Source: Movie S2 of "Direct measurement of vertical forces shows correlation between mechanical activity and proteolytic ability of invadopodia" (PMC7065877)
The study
The authors use ERISM, an interference-based force imaging method, on UM-SCC-1 human head and neck squamous carcinoma cells. Cells sit on a soft elastomer between two thin gold mirrors; local changes in its thickness are converted into stress maps. Invadopodia are small actin-rich protrusions that can degrade matrix. The authors call them mature if the fluorescent gelatin beneath is degraded, immature if not.

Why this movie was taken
To follow invadopodial force in a living cell whose invadopodia are predominantly mature; Movie S1 is the counterpart with immature ones. Left: phase contrast. Middle: ERISM stress map, Fourier-filtered to remove broad deformation from whole-cell contractility; colour scale -20 (dark) to 10 Pa (white). Force is integrated over areas of downward stress. Black and green circles mark two invadopodia. Right: integrated force (pN) of these two against time (min), presumably in matching colours. 30 frames, printed clock 0 to 29 min, about 1 min apart. Scale bar 10 µm. Gelatin fluorescence is not shown.

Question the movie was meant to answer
How does the force of individual invadopodia behave over time in such a cell?

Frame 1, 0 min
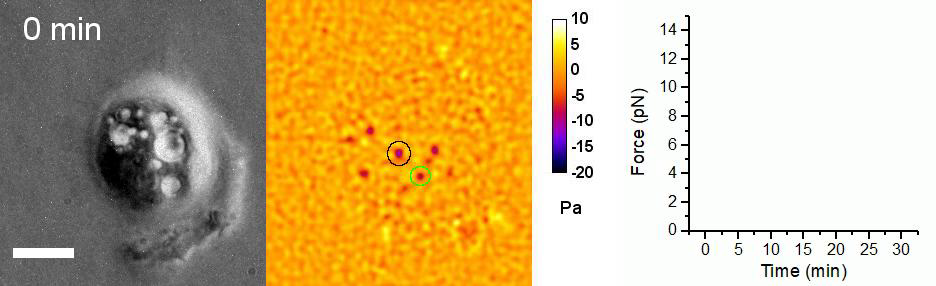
A single UM-SCC-1 carcinoma cell is pushing into its soft substrate at several discrete points, probably through invadopodia on its underside. An invadopodium has a core of branched actin, built by Arp2/3 with N-WASP and cortactin, whose polymerization drives the membrane down. In podosomes a surrounding adhesive ring pulls upward against this push (PMC10202956), and squamous carcinoma invadopodia also carry vinculin and talin rings (PMC4430312). Maturation adds proteases such as MT1-MMP, so that force and matrix digestion can act at the same site. The experiment asks whether single invadopodia in a cell with mostly mature ones push steadily, fluctuate or die away.

At this moment the cell has a thick, vacuole-rich body and a thin, ruffled lamella spreading to one side. About five or six compact spots of downward stress, each roughly 1.5 µm across, lie beneath the body or just at its margin rather than at the lamellar edge; in other cancer cells, too, invadopodia lie mostly close to the nucleus (PMC4377574). The black-circled site presses at about 10 Pa or slightly more, the green-circled one somewhat less; 10 Pa over 1.5 µm² is only 15 pN. Weak paired up-and-down patches near the lamella may reflect adhesions twisting the surface. Neither force trace has begun, and without the gelatin signal the maturity of each site cannot be checked here.

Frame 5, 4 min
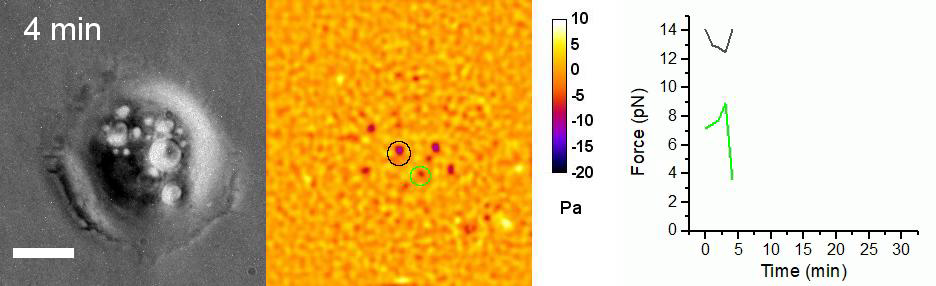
The two marked invadopodia are already behaving differently, which suggests that each site's push is set locally. The green-circled one strengthens from about 7 to 9 pN over three minutes, then falls to below 4 pN within one minute as its stress spot fades. The black-circled one sags from about 14 to 12.5 pN and returns to 14 pN during that same minute, and the unmarked sites next to the green one keep pressing, so a cell-wide loss of contractility is an unlikely cause. The black site's small dip may be within measurement noise.

Invadopodial actin is known to turn over quickly, so the green site may have lost polymerization in its core or tension in its adhesive ring; force alone cannot separate these. It still presses weakly, so this may be a pause rather than disassembly. Another unmarked site at the body margin near the green one, only faint at 0 and 1 min, presses clearly from 2 min and persists.

Meanwhile the ruffled lamella travels along the cell's rim, from the green site's flank around the lower end and onto the opposite flank, so Arp2/3-driven protrusion is probably being handed from one stretch of edge to the next. The pressing sites stay where they are.

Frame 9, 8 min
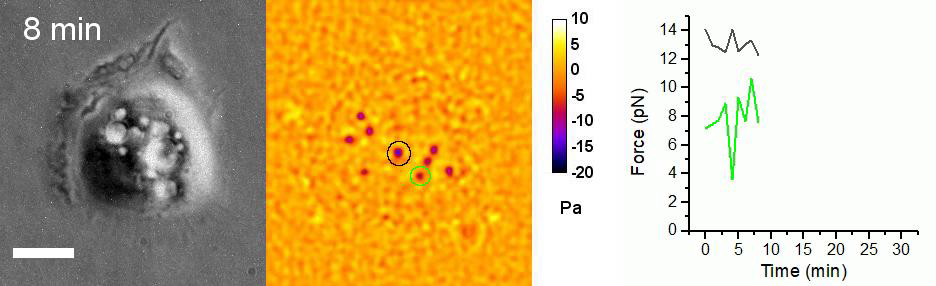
The green-circled invadopodium resumes pushing at the same spot, so its collapse at 4 min was a pause rather than disassembly. Its force returns to about 9 pN within a minute, then swings between about 7.5 and 10.5 pN, while the black-circled one stays at 12 to 13.5 pN. The two rise and fall together in some minutes and oppositely in others, which favours mainly local control. Recovery in place suggests that a core or adhesive scaffold survived and that actin polymerization or ring tension was restored. With one sample per minute, faster cycles would be missed, and noise may account for the smaller swings.

The cell also recruits more of its sites. On the flank opposite the green one, two faint sites become strong by 6 to 8 min, one of them doubling its peak stress from about 6 to 11 Pa within a minute, and a small site beside an established one strengthens near the green site by 7 min. Most were already pressing weakly, so reactivation or growth is more likely than birth from nothing.

The lamella continues around the rim along the opposite flank and reaches the upper end, where it forms a pointed extension. It has left its starting flank, and there the paired stress patches weaken, consistent with adhesions letting go.

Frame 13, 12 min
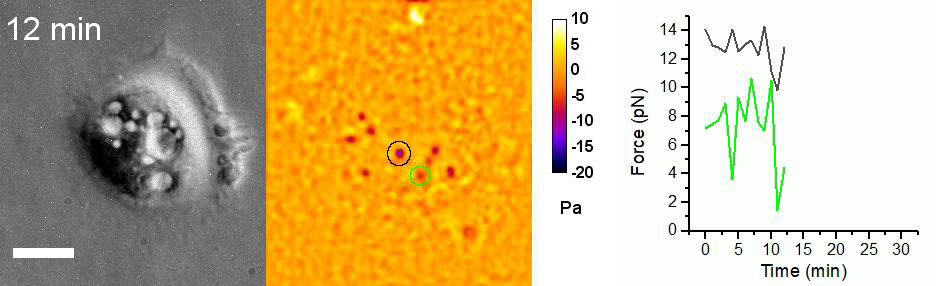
The green-circled invadopodium loses its push a second time, falling from about 10.5 to 1.4 pN between 10 and 11 min, then recovering to about 4.5 pN at the same spot. Its scaffold therefore probably survives repeated losses of force, though two collapses do not establish a rhythm.

This time other sites weaken too. The black-circled invadopodium slides from about 14 to 10 pN over 9 to 11 min and rebounds to nearly 13, its largest swing so far. At 11 min the pressing sites beside the green one fade, and so does one site on the opposite flank, while the outermost sites on that flank hold. Most of the faded sites strengthen again by 12 min. A shared input, perhaps a dip in actomyosin tension, may therefore act on top of local control, although it spares some sites. A lapse in map quality is unlikely, because the stress background is no noisier than before.

Meanwhile the lamella passes over the upper end and sweeps down the green site's flank, folding into ruffles by 11 to 12 min. Since 0 min it has travelled most of the way around the cell, about 300° in 12 min. The cell body shifts about 2 µm toward the upper end after 6 min, but the pressing sites stay fixed to the substrate. Most weakened sites lie toward the advancing flank, so protrusion may divert actin or relax tension there, but this is only a coincidence in time so far.

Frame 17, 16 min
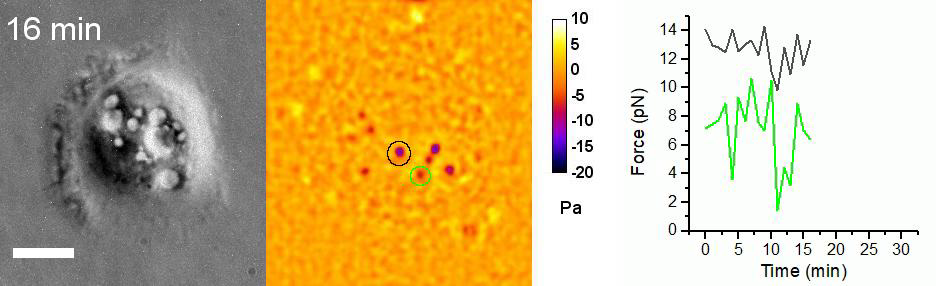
The pressing sites are rebalancing across the cell. On the flank where the lamella is now pulling in, the green-circled invadopodium climbs from about 3 to 9 pN between 13 and 14 min, then eases to 6.5 pN. Its unmarked neighbours there press harder by 16 min. On the opposite flank, one outer site sinks to the background by 14 min and two others weaken. The lamella does not carry its circuit on past the green site's flank: it withdraws there, and new ruffles form over the upper end and the opposite flank at 15 to 16 min.

This fits the earlier link between protrusion and lost push, but the fading begins before the new lamella is visible. Diversion of actin into that protrusion is therefore not a sufficient explanation. A shift in cortical tension or Rho-family signalling could drive both, though neither is measured here.

The black-circled invadopodium alternates between about 11 and 14 pN each minute, so one-minute sampling may hide its true rhythm. It moves with the green one until 15 min, then they diverge, consistent with shared input plus local control.

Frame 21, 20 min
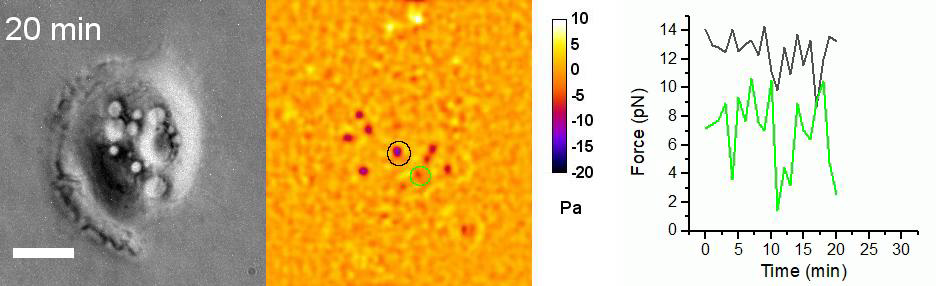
The pressing sites rebalance again, but in a direction that argues against a simple trade-off between protrusion and push. As the ruffled lamella extends along one flank from 17 to 20 min, the invadopodia on that side strengthen, and an outer site lost in the background at 14 min returns or forms anew. On the opposite flank, where no lamella is spreading, the sites near the green-circled one weaken. Competition for actin with the lamella is therefore an unlikely general cause; shifting cortical tension or Rho-family signalling remains possible but unmeasured. The lamella now advances around the rim toward the lower end, the reverse of its first circuit, so the signal that positions it is not locked to one direction.

The two marked sites briefly meet and then separate sharply. The black-circled invadopodium drops to its lowest force yet, about 8.7 pN at 17 min, while the green one rises to about 9 pN. The black one then recovers to about 13.5 pN by 19 min, whereas the green one peaks near 10.5 pN at 18 min and falls to 2.5 pN by 20 min. This third collapse spans two minutes, and local control of core polymerization or ring tension probably dominates here.

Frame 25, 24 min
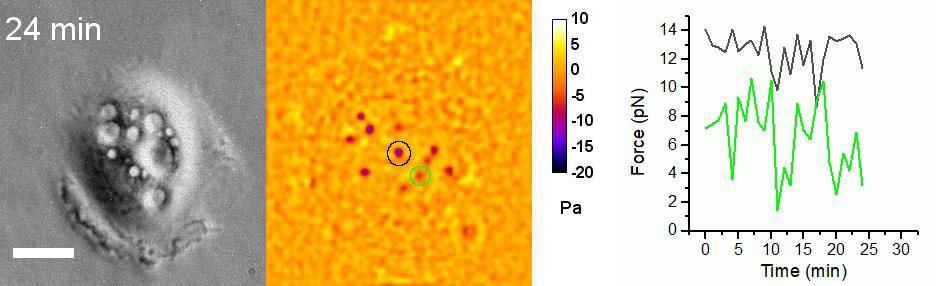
The black-circled invadopodium settles into its steadiest push since the early minutes, holding about 13 to 13.7 pN from 19 to 23 min before easing to about 11.3 pN. Its minute-by-minute alternation was therefore a passing phase, not a fixed rhythm. The green-circled one resumes pushing at the same spot but recovers only partly, swinging between about 3 and 7 pN. Its core or adhesive ring is probably still present but carrying less load, through weaker actin assembly or less ring tension. Both drop at 24 min, a possible shared input, though one sample cannot establish it.

The cell also adds push elsewhere. A site just beyond the green one, silent from 13 to 19 min, reappears by 21 min and strengthens by 23 min, and a faint site emerges beside the black one at 24 min.

The lamella withdraws from the upper part of one flank and sweeps around the cell's lower end, its ruffles reaching toward the other flank by 24 min. The pressing sites it leaves behind persist, some pressing hardest at 21 to 23 min. These same sites strengthened a few minutes after the first ruffle reached that flank too, so any coupling is probably delayed rather than an immediate competition; two passes cannot settle it.

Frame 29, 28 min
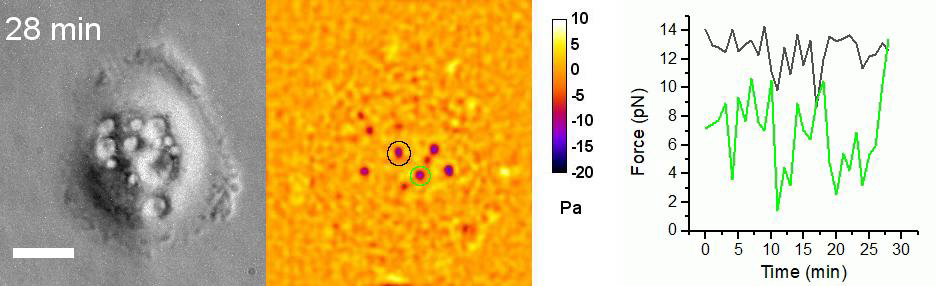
The green-circled invadopodium stages its strongest recovery yet, so its long weak spell was reversible. Its force creeps from about 3 to 6 pN by 26 min, then more than doubles to about 13 pN by 28 min, overtaking the black-circled one, which it had only met at 17 min when that one dipped. Its stress spot darkens in place, which suggests that a surviving core resumed polymerizing, its ring regained tension, or both. The black-circled one changes far less, from about 11.3 to 12.6 pN, so the surge exceeds any change there.

The neighbours show that the surge is partly regional. Unmarked sites beside the green one press harder by 27 to 28 min, while those at the upper opposite flank fade after 25 min, one sinking to the background by 26 min. The lamella leaves the lower end and spreads up the strengthening flank, reaching the top by 28 min. As at 20 min, protrusion and push rise on the same side, but the inconsistent record still argues against a fixed link. The cell body, which has slid about 2 µm further toward the lower end since 24 min, moves over sites that stay put.

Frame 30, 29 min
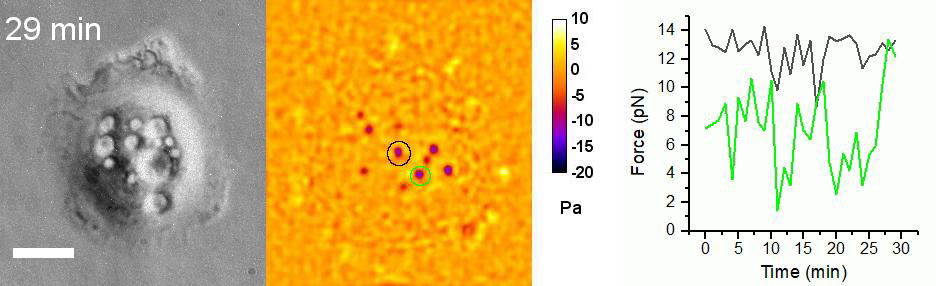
The green-circled invadopodium keeps most of its regained push, easing only from about 13.4 to 12.2 pN, while the black-circled one edges up to about 13.3 pN. Both changes may be noise, but two successive high readings make the green site's surge unlikely to be a single bad measurement. How long it would last is unknown, because the movie ends here.

The lamella pulls back from the flank beside the green site and now ruffles mainly over the cell's upper end. The invadopodia on that flank keep pressing, again suggesting loose coupling to protrusion, while a lone site on the opposite flank weakens.

Over 29 minutes both marked invadopodia therefore stay in place while their force fluctuates: about 8.7 to 14 pN in one, 1.4 to 13.4 pN in the other, with no clear shared rhythm. Durable scaffolds with changing core polymerization or ring tension would explain this, though neither was measured, and two sites cannot establish what maturity contributes.

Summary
This UM-SCC-1 cell presses on its substrate through small, stationary sites beneath its body and at the body's margin, probably invadopodia. In such structures, polymerizing branched actin is known to drive the core downward; an adhesive ring, present in squamous carcinoma invadopodia (PMC4430312), may balance that push as it does in podosomes.

The black-circled invadopodium stays near 12 to 14 pN until 9 min, dips to about 10 pN at 11 min, alternates, reaches its minimum of about 8.7 pN at 17 min, then holds near 13.5 pN from 19 to 23 min. The green-circled one collapses at 4, 11 and 20 min and recovers in place each time, only partly at first after 20 min. It then surges to about 13.4 pN at 28 min and keeps most of that push at 29 min.

Unmarked sites, many faint at first, strengthen by 8 min; later some fade, others return, and load shifts between flanks. Meanwhile the ruffled lamella travels around the rim, about 300° in 12 min, then reforms and sweeps back in the opposite sense. The cell body shifts by 2 to 4 µm, but the sites stay within about 0.2 µm. Durable scaffolds with variable actin assembly or ring tension would explain this, but neither was measured.

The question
Individual invadopodia in this cell keep their positions, but their force fluctuates from minute to minute. The green-circled one ranges from about 1.4 to 13.4 pN and the black-circled one from about 8.7 to 14 pN, and the two traces are essentially uncorrelated. Neither has a clear rhythm, unlike podosomes, which can oscillate with periods of several minutes (PMC10202956). The traces and stress spots show this best at 4, 11, 17, 20 and 28 min.

The movie answers the question partly. Persistence and fluctuation over half an hour are clear, and neither marked site reaches zero. In Movie S1, with immature invadopodia, both marked sites spend long stretches at zero between brief peaks of about 8 to 9 pN. That fits steadier pushing in the more mature cell, but it compares two sites in each of two cells, sampled at different intervals (1 and 2.5 min) and for different durations. Faster cycles may be missed, smaller swings may be noise, and without gelatin fluorescence neither site's maturity can be checked.

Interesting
1. The green-circled invadopodium nearly loses its push yet recovers at the same spot. A core or ring probably survives the loss (moderate confidence), although rapid reassembly at a marked site is possible. In another squamous carcinoma line, most invadopodia persist in one place for over an hour (PMC4430312), which fits. Imaging cortactin, Tks5 and vinculin alongside ERISM at intervals of seconds would distinguish these.

2. Neighbouring sites sometimes change together: those near the green one fade at 11 min and strengthen by 27 to 28 min, while some on the opposite flank weaken after 25 min. The groups are not strict, since one opposite-flank site also fades at 11 min. Regional tension or Rho signalling could redistribute load (low to moderate confidence). Correlating all sites with a RhoA biosensor, then activating RhoA locally with light, would test this.

3. The lamella circulates and reverses while the pressing sites stay fixed under a body that slides over them. On the flank opposite the green site, push peaks about 3 min after each passage of the ruffles, but the green site's flank shows no such consistent lag, and there are only two passes (low confidence). A travelling Rac1 signal might leave a delayed rise in tension or actin assembly behind it; locally activating Rac1 while measuring force would test this. Depleting Tks5 and tracking body movement would test whether invadopodia anchor the cell.

